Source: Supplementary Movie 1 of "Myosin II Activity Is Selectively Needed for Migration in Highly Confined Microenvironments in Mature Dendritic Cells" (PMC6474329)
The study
The authors use mouse bone marrow-derived dendritic cells, matured with bacterial lipopolysaccharide (LPS), and test what the motor protein myosin II does when these cells migrate in tissue explants, collagen gels and microfabricated channels.

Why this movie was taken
It is part of the collagen gel chemotaxis assay. LPS-activated cells are embedded in a 3D rat tail collagen I gel (3 mg/ml) in a small chamber, and medium with the chemokine CCL21 (200 ng/ml) is added outside so that a gradient forms in the gel. Left panel: control cells. Right panel: cells treated with blebbistatin, a myosin II inhibitor (50 µM in the methods, 1 h before and during migration). Transmitted light, without fluorescent markers; the methods give a 10x phase objective. The printed clock runs from 00:00 to 03:58 h:min over 120 frames, so about 2 min per frame. Scale bar 100 µm. The side the chemokine comes from is not marked in the frames.

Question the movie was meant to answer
How do control and blebbistatin-treated cells move in a collagen gel with a CCL21 gradient, in speed and in direction?

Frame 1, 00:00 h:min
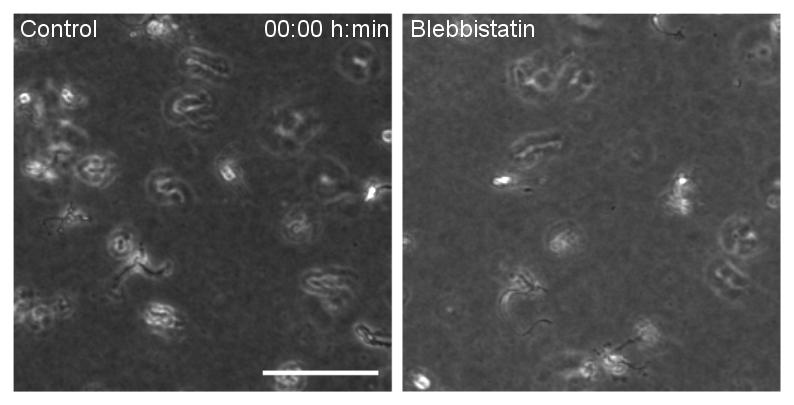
These are dendritic cells matured with LPS, spread through the depth of a collagen I mesh. From other work, maturation raises the receptor CCR7, which reads CCL21, the chemokine that guides these cells to lymphatic vessels and lymph nodes. In a 3D gel they crawl in an amoeboid way, with little adhesion: actin polymerization pushes protrusions between the fibres, while myosin II contracts the cortex, helping to pull in the rear and squeeze the nucleus through narrow pores. Blebbistatin blocks the myosin II motor but leaves actin assembly largely available, so the comparison asks how much speed and steering depend on contraction.

At the start, both populations already have migratory shapes. Several control cells are elongated or bent, as if threading around fibres, others are compact, and a few extend thin branched processes. Blebbistatin-treated cells, already about an hour in the drug, include rounded, elongated and branched forms too, so myosin II inhibition has not abolished polarity or protrusion. The ringed, blurred cells lie above or below the focal plane, which hides their true outline. No common orientation stands out, and a single frame gives neither speed nor direction; the gradient is probably still forming, and its source is unmarked.

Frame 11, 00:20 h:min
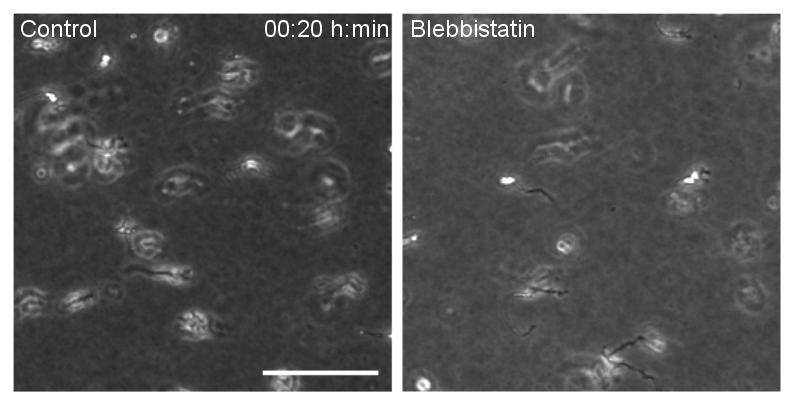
The control dendritic cells are already crawling through the collagen, and most share one heading. Several bodies advance about 15–30 µm in 20 min and one branched cell nearly 50 µm, while a neighbouring out-of-focus cell stays put, which argues against gel drift. This shared bias suggests the CCL21 gradient is already being read, though its source is unmarked. The branched cell draws in its arms within about 4 min, then extends new ones as it advances, so probing and retraction cycle quickly. Others carry the body ahead of a thin tail, probably a rear being pulled in by myosin II.

Blebbistatin-treated cells keep remodelling but mostly gain less ground. One extends a long, thin process from a compact body that barely moves, and a branched group keeps its long extensions. This fits actin-driven protrusion uncoupled from contraction, with bodies and rears left behind. At least one elongated cell still advances about 20 µm in the controls' general direction, so the block is incomplete and steering may survive; these few cells cannot settle it yet.

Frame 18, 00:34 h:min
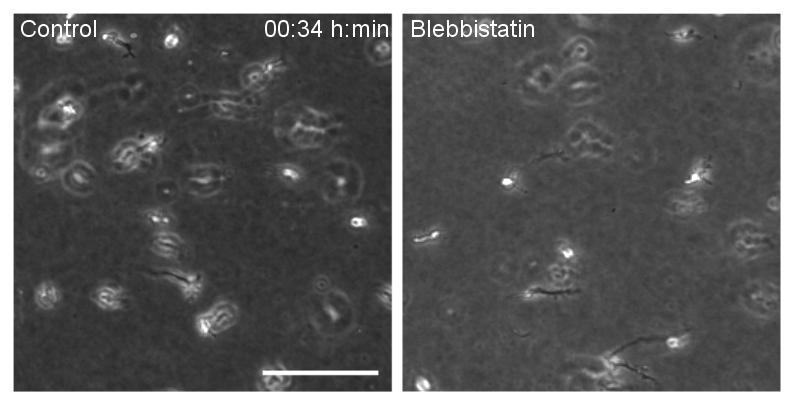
The control dendritic cells now hold their heading more clearly: they gain a median of about 14 µm in 14 min, the faster ones 25–37 µm, nearly all toward the same side. One cell sends a process sideways for a few minutes, then withdraws it and moves on along the shared heading, as expected if CCL21 sensing stabilizes favourable protrusions. Another body stretches away from a fixed point behind it and separates at about 00:32, leaving a small spot in place: probably a rear attachment that gave way and shed a fragment, though the spot could be debris. The long-tailed cell splays its front sideways while its tail end slides forward.

Blebbistatin-treated cells are more uneven, with a median gain near 5 µm. The compact cell withdraws most of its long process without moving its body, so some retraction survives, perhaps through actin disassembly or residual myosin II, although tilting out of focus could contribute. Another body moves about 17 µm alongside a long process that belongs to the branched group; the process runs past the body, so it is more likely the branched cell's own arm than a held tail. The few that move mostly share the controls' heading, which strengthens the case that steering persists.

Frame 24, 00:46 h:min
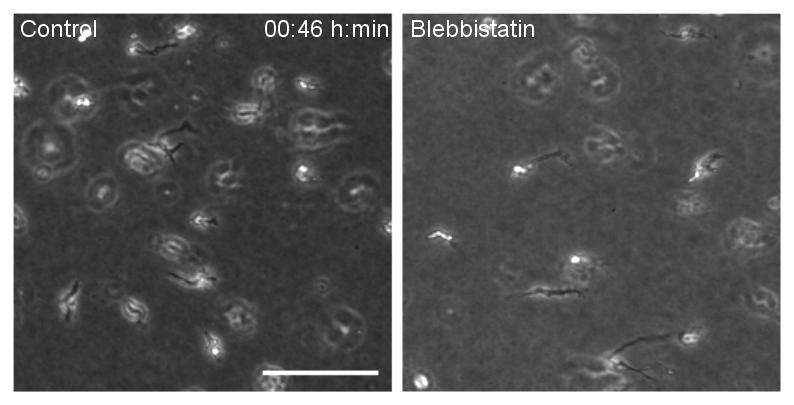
The control dendritic cells keep pairing front advance with rear recovery, so whole bodies move on. Tracked bodies gain a median of about 13 µm in 12 min, several 20–25 µm (about 2 µm/min) and one nearly 40, mostly along the shared heading. The long-tailed cell gains more ground at its tail than at its front and so shortens. An out-of-focus neighbour loses its long trailing process around 00:42–00:46 and becomes compact, as expected if myosin II pulls in the rear, though defocus could hide a remnant. Steering is not rigid: one cell forks its front into two arms, probably testing alternative gaps, and two overlapping cells separate as one turns off-axis.

Blebbistatin-treated cells still polarize, and their movers gain only about 10–20 µm, largely along the same heading. The compact cell that lost its first process elongates and by 00:46 carries a second long one, now pointing along the shared heading, so it has redirected its front. The cell beside the branched group advances about 13 µm while the group's long arm stays where it was. Another extends its front from a fixed rear, and the long, thin cell stays in place. Speed therefore looks more affected than direction, in this small sample.

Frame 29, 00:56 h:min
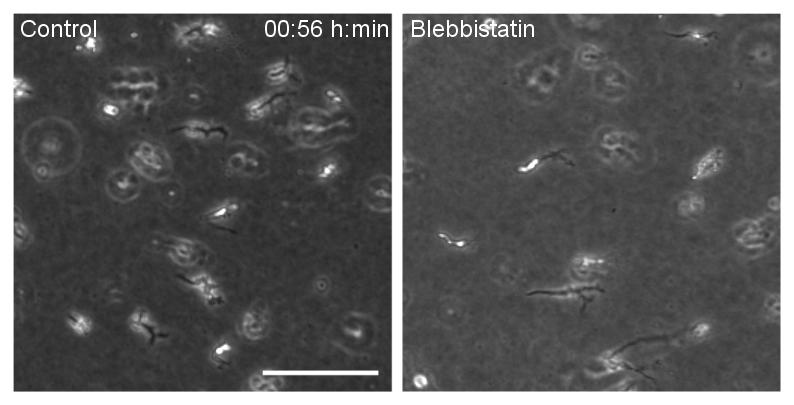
The control dendritic cells are resolving competing protrusions and then committing the whole body. The forked cell drops one arm within about 2 min, moves its body along the other clear of its neighbour, and has gained roughly 25–30 µm by 00:56. A second side branch at its front appears around 00:54 and is gone 2 min later. Probably, contraction and membrane tension help one front win, while CCL21 biases which one. An out-of-focus cell stretches to about 80 µm, then shortens from behind between 00:54 and 00:56, consistent with rapid rear retraction, though overlap with another cell could exaggerate its length. Two cells move more obliquely, so steering remains a bias.

Blebbistatin-treated cells still build fronts, mainly along the same heading, but the best bodies gain about 10–15 µm and half gain under 5. The long, thin cell extends and forks its front by roughly 15 µm while its rear stays fixed. The redirected cell keeps its new long process and forks its tip. The cell beside the branched group advances about 13 µm as a gap opens between its own short tail and the branched cell's arm, so poor rear release is not shown there.

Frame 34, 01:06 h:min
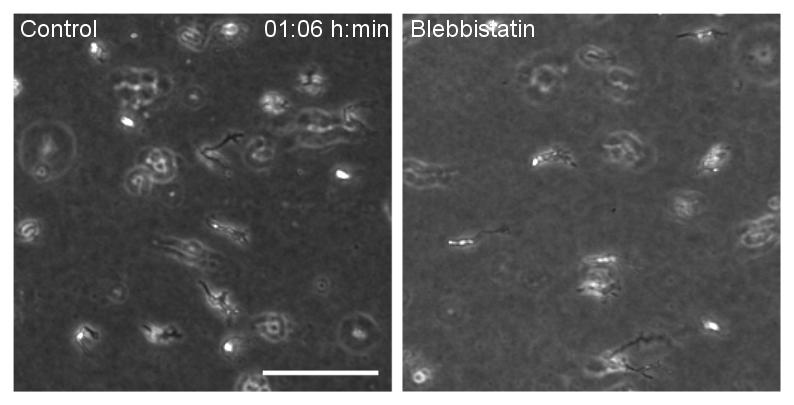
Control dendritic cells are resetting their polarity and rebuilding fronts within minutes, still mostly along the shared heading. One elongated cell collapses to a compact form by 00:58, stays compact until about 01:02, then grows a new branched front by 01:06. Another probes with two diverging arms: the upper one reaches out around 01:00, is withdrawn by 01:06, and the body enters the other. Probably, CCL21 sensing and actin assembly select the front while myosin II helps clear losing arms. Other bodies gain about 10–25 µm.

Blebbistatin-treated cells mostly gain 4–8 µm, a few 10–16, although one blurred cell's front enters by about 30 µm. One extends a thin process about 30 µm ahead of a slow body. However, the long, thin cell steadily shortens from behind by about 45 µm while its front hardly moves, so rear recovery is not abolished; residual myosin II or actin disassembly could explain it. The branched cell keeps its long arm in place as its neighbour draws clear, which confirms that the arm is its own.

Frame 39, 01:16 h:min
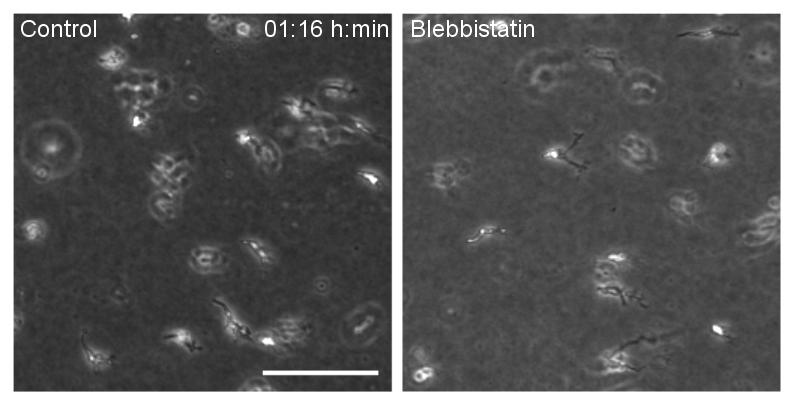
The control dendritic cells are completing crawling cycles: the front advances, the rear briefly holds, then the tail follows. One cell moves ahead while its tail tip stays put until about 01:10, drawing the tail out to roughly 35 µm. By 01:14 the tail has largely been pulled in, fastest after 01:12, and the body has gained about 30 µm. This timing fits a held rear letting go under myosin II contraction, though tension itself is not visible. A V-shaped cell lengthens one arm, and by 01:12–01:14 its other branch is gone and the body has slid into the chosen arm. Another cell leaves a tail behind as it turns obliquely, so steering remains a bias.

Blebbistatin-treated cells still translocate, but more slowly. The cell with a long front process moves its rear about 15 µm into it without extending the tip, further evidence that rear recovery is slowed, not abolished. Another forks around 01:10–01:12 and still keeps both arms at 01:16, perhaps reflecting weaker competition between fronts. The branched group stays put with its arms extended.

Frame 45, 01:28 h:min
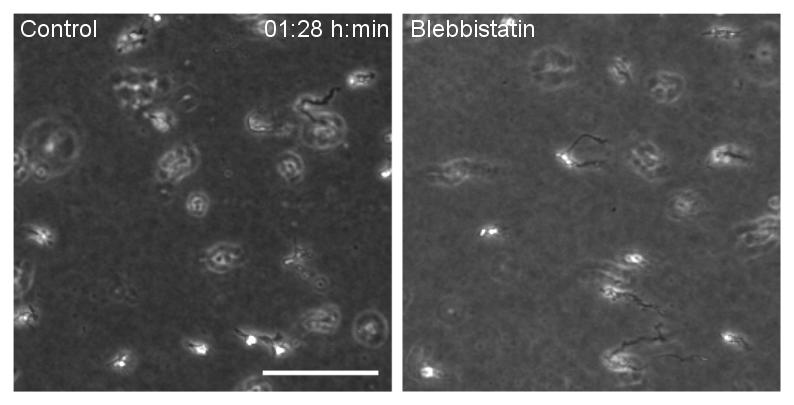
Control dendritic cells turn forward reach into whole-body movement within minutes. One holds its body still until about 01:22 while a short process probes ahead, then advances about 12 µm by 01:24. Another moves its body into its leading end as its rear shortens, becomes compact by 01:22, then rebuilds a branched front, gaining about 35 µm overall. Several others advance 20–35 µm along the shared heading. This fits actin-built fronts followed by myosin II-driven recovery of the rear.

In blebbistatin, the forked cell keeps both arms. The upper one lengthens and curves toward the shared heading, but the body gains only about 8 µm. This fork has now lasted roughly 18 min, supporting weaker competition between fronts, although it is one cell. The branched cells lengthen processes forward, while their bodies hardly move. Yet another cell shortens into a compact form almost in place, so retraction persists without productive advance. Most movers gain about 8–18 µm, mainly forward: speed still looks more impaired than steering.

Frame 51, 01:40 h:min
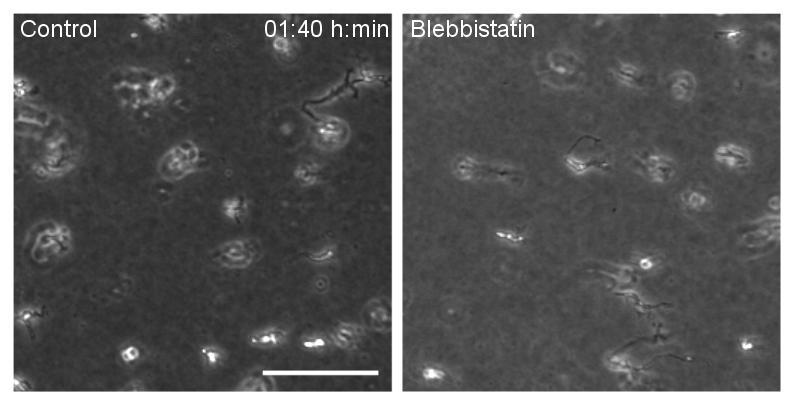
The control dendritic cells are again coupling front growth to rapid rear recovery. Two overlapping cells lose the dark process between them from 01:30 to 01:32, then draw apart, the leading one gaining nearly 30 µm. Another bends, straightens and then holds its front from 01:36 while its rear moves up about 15 µm, as expected if myosin II contracts behind a settled front. Several bodies gain 20–35 µm along the shared heading, some only about 10. One branched cell stretches to roughly 75 µm with its rear end unmoved, so a held rear is not unique to inhibited cells, although overlap could exaggerate its length.

In blebbistatin, the forked cell's body moves about 12 µm into its lower arm, yet the upper arm persists. Choice between fronts therefore looks slowed rather than absent, refining my earlier reading. The lowest branched cell's body stays put while its thinnest process shortens. Most movers gain 5–18 µm, still mainly forward, consistent with impaired speed and retained steering.

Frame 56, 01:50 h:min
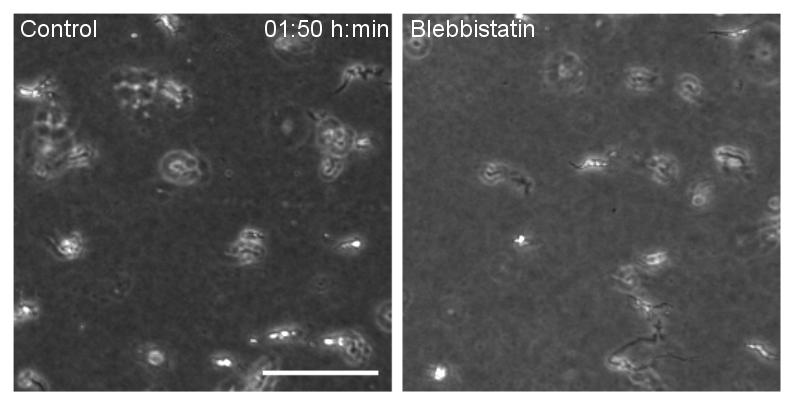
The control dendritic cells are freeing held rears while mostly keeping the shared heading. The branched cell whose rear was stuck lets go abruptly at 01:42 and brings it forward about 30 µm by 01:50, probably through detachment plus myosin II contraction; a short dark strip stays at the break, either a torn-off rear arm or part of the cell beneath. A bright cell leaves its front end around 01:44, so its earlier 75 µm length probably included two overlapping cells. Rear recovery is not always complete: another body advances about 10 µm while a small spot behind it stays fixed, perhaps a stuck tail tip or shed membrane. One cell travels nearly 30 µm almost across the shared axis until it overlaps a neighbour, so CCL21 guidance remains a bias.

In blebbistatin, the forked cell finally resolves. Its upper arm persists to 01:44, fades at 01:46 and is gone by 01:48, leaving an elongated body with a short tail. Choosing a front thus took over half an hour, slowed but not lost. Another body gains about 20 µm into its long front, a few gain 8–13 and half gain under 5, and the lowest branched body stays put.

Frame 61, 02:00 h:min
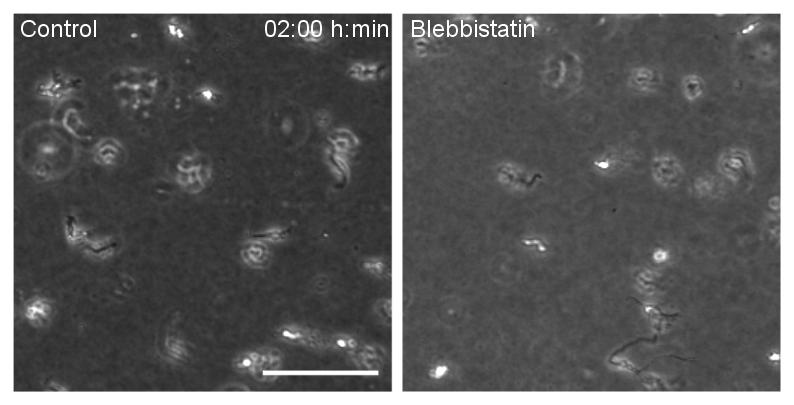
The control dendritic cells are alternating between stretched and compact forms, and ground gained in front is quickly followed by the rear. One stretches around 01:54–01:56, becomes compact by 01:58 and ends about 25 µm ahead; another condenses while gaining a similar distance. This fits actin-driven advance followed by myosin II contraction. Below them, a compact body opens into a bent shape about 45 µm long, its front advancing obliquely while an upright process stays behind. That may be a held rear, or a second cell uncovered as they separate. A second small spot, behind a different cell, has not moved although the body is now nearly 50 µm away, so shed material or unrelated debris is likelier than an attached tail.

In blebbistatin, one cell loses its trailing process by 01:52 and becomes compact by 02:00, but gains only about 10 µm: shape recovery still occurs without matching travel. Several bodies gain 10–15 µm, others under 6, and the lowest branched cell stays put. Movers remain mostly forward-directed, so speed still looks more affected than steering.

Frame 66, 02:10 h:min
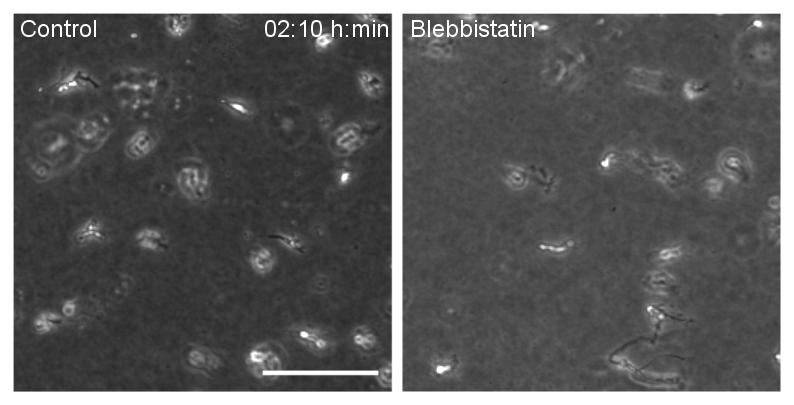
The control dendritic cells are completing the cycle quickly, and the bent shape I was unsure of proves to be two cells, because it splits by 02:04. The leader gains about 45 µm in 10 min, among the fastest advances so far, along the shared heading. The follower loses its upright process between 02:02 and 02:04, becomes compact, then builds a three-pronged front by 02:10 after only about 10 µm. This fits fast rear or side-arm recovery, probably by myosin II, before actin probes again. Several others gain 15–30 µm, one bright cell by stretching obliquely, while one large out-of-focus cell hardly moves.

In blebbistatin, protrusion again outpaces the body. The upper branched cell lengthens its forward process by about 10–15 µm and the lowest extends another, while both bodies stay put. A bright body also remains still as a blurred link forms to its neighbour, perhaps a long front or merely overlap. The small elongated cell does better, moving its rear about 15 µm and its front slightly more, so travel remains possible, still mainly forward.

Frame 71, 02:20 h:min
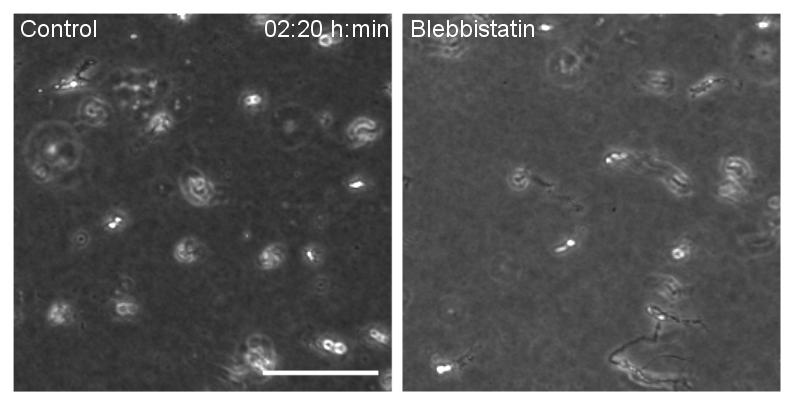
The control dendritic cells show how quickly a held rear can be recovered. One reaches its forward position by about 02:14 while a tail of roughly 25 µm stays behind. That tail persists to 02:18 and is gone by 02:20, leaving a compact body, as expected if detachment and myosin II contraction act together. Another covers nearly 50 µm in 10 min, and the recent leader adds about 30. The cell I described as having a three-pronged front moves on about 20 µm but leaves a small, fixed round remnant, so one prong may have been a rear fragment or separate debris. One branched control cell only redirects its front.

In blebbistatin, reach still outpaces travel: one cell extends a process about 25–30 µm farther ahead and another grows a new one, while both bodies barely move. Yet the small elongated cell brings its rear up about 13 µm with its front nearly still. Recovery thus persists, and net movement remains small but mostly forward.

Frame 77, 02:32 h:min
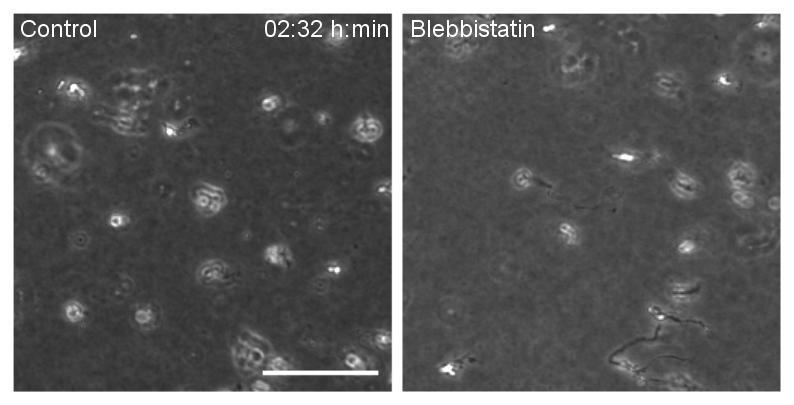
The control dendritic cells keep pairing rapid recovery with travel, and one shows how they steer. It creeps obliquely until about 02:26, then builds a new front to one side by 02:28 and turns toward the shared heading, covering nearly 30 µm overall. Probably, CCL21 sensing relocates actin assembly while myosin II helps clear the old front. Several others gain 15–25 µm, though some under 7. The branched control cell drops its side arm by 02:24 and shortens from behind between 02:28 and 02:32, yet its body hardly moves, so compaction without progress is not unique to the drug.

In blebbistatin, the small elongated cell compacts and shifts about 10 µm across the shared axis, possibly also in depth. An upper elongated cell pulls its rear into a nearly stationary front. The blurred link between two neighbours disappears by about 02:28, which does not settle whether it was a front or overlap. The long process still reaches farther from an almost still body, and the lower branched bodies stay put. Most movers gain only 5–15 µm, mainly forward.

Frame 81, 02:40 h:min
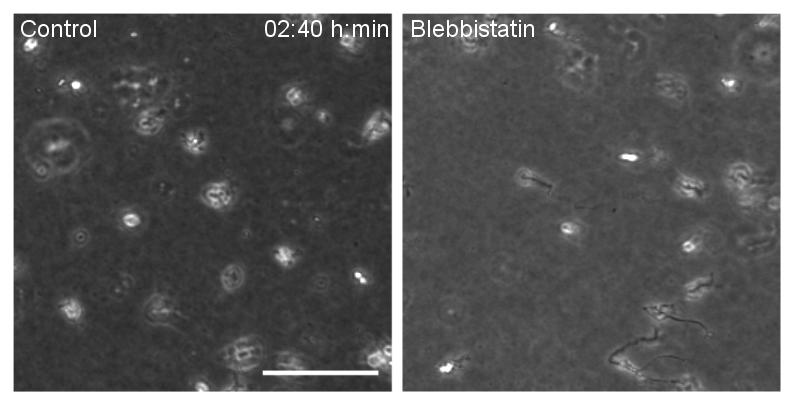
The control dendritic cells are converting stretched forms into compact bodies carried forward, within one or two frames. One overlapping the large out-of-focus cell keeps its trailing streaks until 02:36, loses them by 02:38 and ends about 20 µm ahead, consistent with myosin II-driven rear recovery, though defocus could exaggerate the speed. A neighbour stretches along a broad front at 02:32–02:34, draws together by 02:36, gains nearly 25 µm, and by 02:40 has short processes on several sides, probably testing gaps before choosing a new front. The cell that had turned at 02:28 moves into its leading end and rounds up by 02:38. Others gain 10–25 µm, mainly along the shared heading, while nearly half move under 8.

In blebbistatin, the best mover advances about 12 µm with an angled front process, along the same heading. Most bodies gain under 8 µm, and the lower branched cells keep their long extensions almost in place. Reach without matching travel thus persists, and the few clear movers still steer forward.

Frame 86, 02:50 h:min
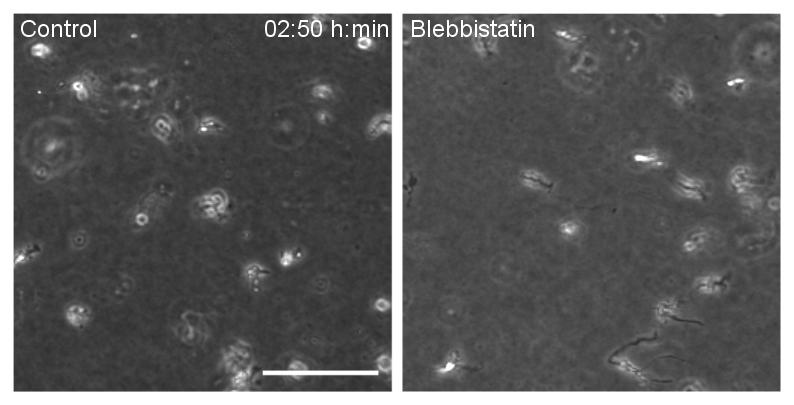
The control dendritic cells are switching between competing fronts within single frames and carrying their bodies along. One rounded cell grows a process by 02:42, holds two diverging prongs at 02:44 and loses that fork by 02:46. It then elongates behind one front by 02:48 and has gained about 20 µm, consistent with rapid front selection by actin and myosin II. Several others advance 20–30 µm, one of them strongly oblique, while a large rounded cell and a few more gain under 10. Another extends faintly and obliquely from a nearly still body, though this may be a second cell out of focus.

In blebbistatin, the long-process cell finally moves its body about 10 µm into that process, mostly after 02:46, while the process shortens. Reach can therefore become travel even here, but after a long delay, perhaps through residual contraction or actin alone. The lowest branched body stays put as its thin process fades. Other movers gain about 5–15 µm, still mainly forward.

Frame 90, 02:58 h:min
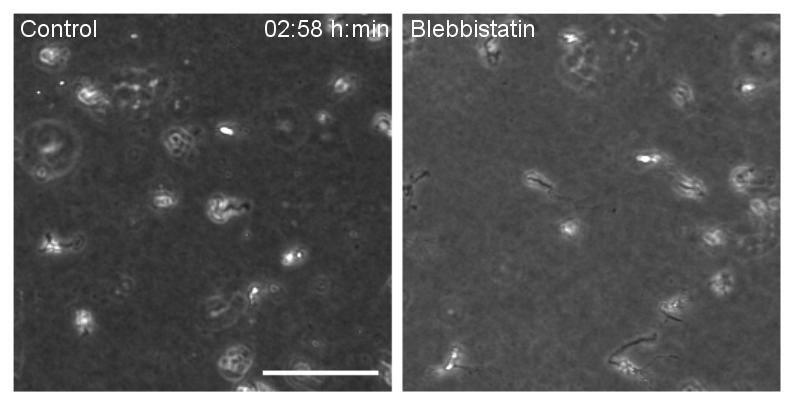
The control dendritic cells are carrying bodies into fronts already laid out. The faint oblique extension I left uncertain was probably the same cell's front: its body slides into it between 02:50 and 02:54, then draws compact by 02:56, having moved nearly 25 µm. This fits actin probing followed by myosin II-driven rear recovery, although the cell also shifts in focus. The large rounded cell, slow until now, pushes a thick process along the shared heading only at 02:58. Others gain about 10–25 µm, while one moves almost across the axis before sending a short process forward, so guidance remains a bias.

In blebbistatin, the lowest branched cell loses its lower front process by 02:58 without moving its body or its long upper arm. The long-process cell hardly moves and does not shorten: its body fills the near part of the process, while a thin, out-of-focus part still reaches far ahead along the shared heading, much as it has since about 02:26. Reach therefore persists without travel. Two or three others gain 9–11 µm, mostly forward, and several hardly move.

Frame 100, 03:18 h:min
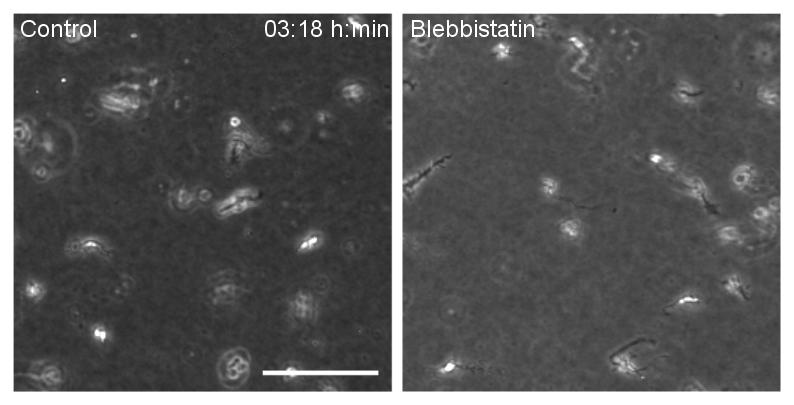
The control dendritic cells are again turning processes into whole-body travel. One with a forward process at 02:58 fills it within about 4 min, is compact by 03:04, then rebuilds a bent, elongated shape, gaining about 30 µm. This fits myosin II-driven recovery before new actin protrusion. Two others gain about 45–55 µm (over 2 µm/min), mainly along the shared heading, repeatedly changing shape. The large rounded cell broadens its thick process into its body but gains only about 10 µm. A bright neighbour becomes a small ring by 03:12 and then stays still: rounding, an end-on view, or a remnant are all possible.

In blebbistatin, the long-process cell slowly recovers its rear and is compact by 03:18, having gained about 15 µm in 20 min, with its thin front still far ahead. The lower-left cell loses its upper arm between 03:14 and 03:18 with almost no travel. A branched cell entering the field becomes one long, straight process, its tip advancing about 20 µm, so front selection still works. One compact cell gains nearly 20 µm, but most move under 13, mainly forward; the lowest branched body stays put.

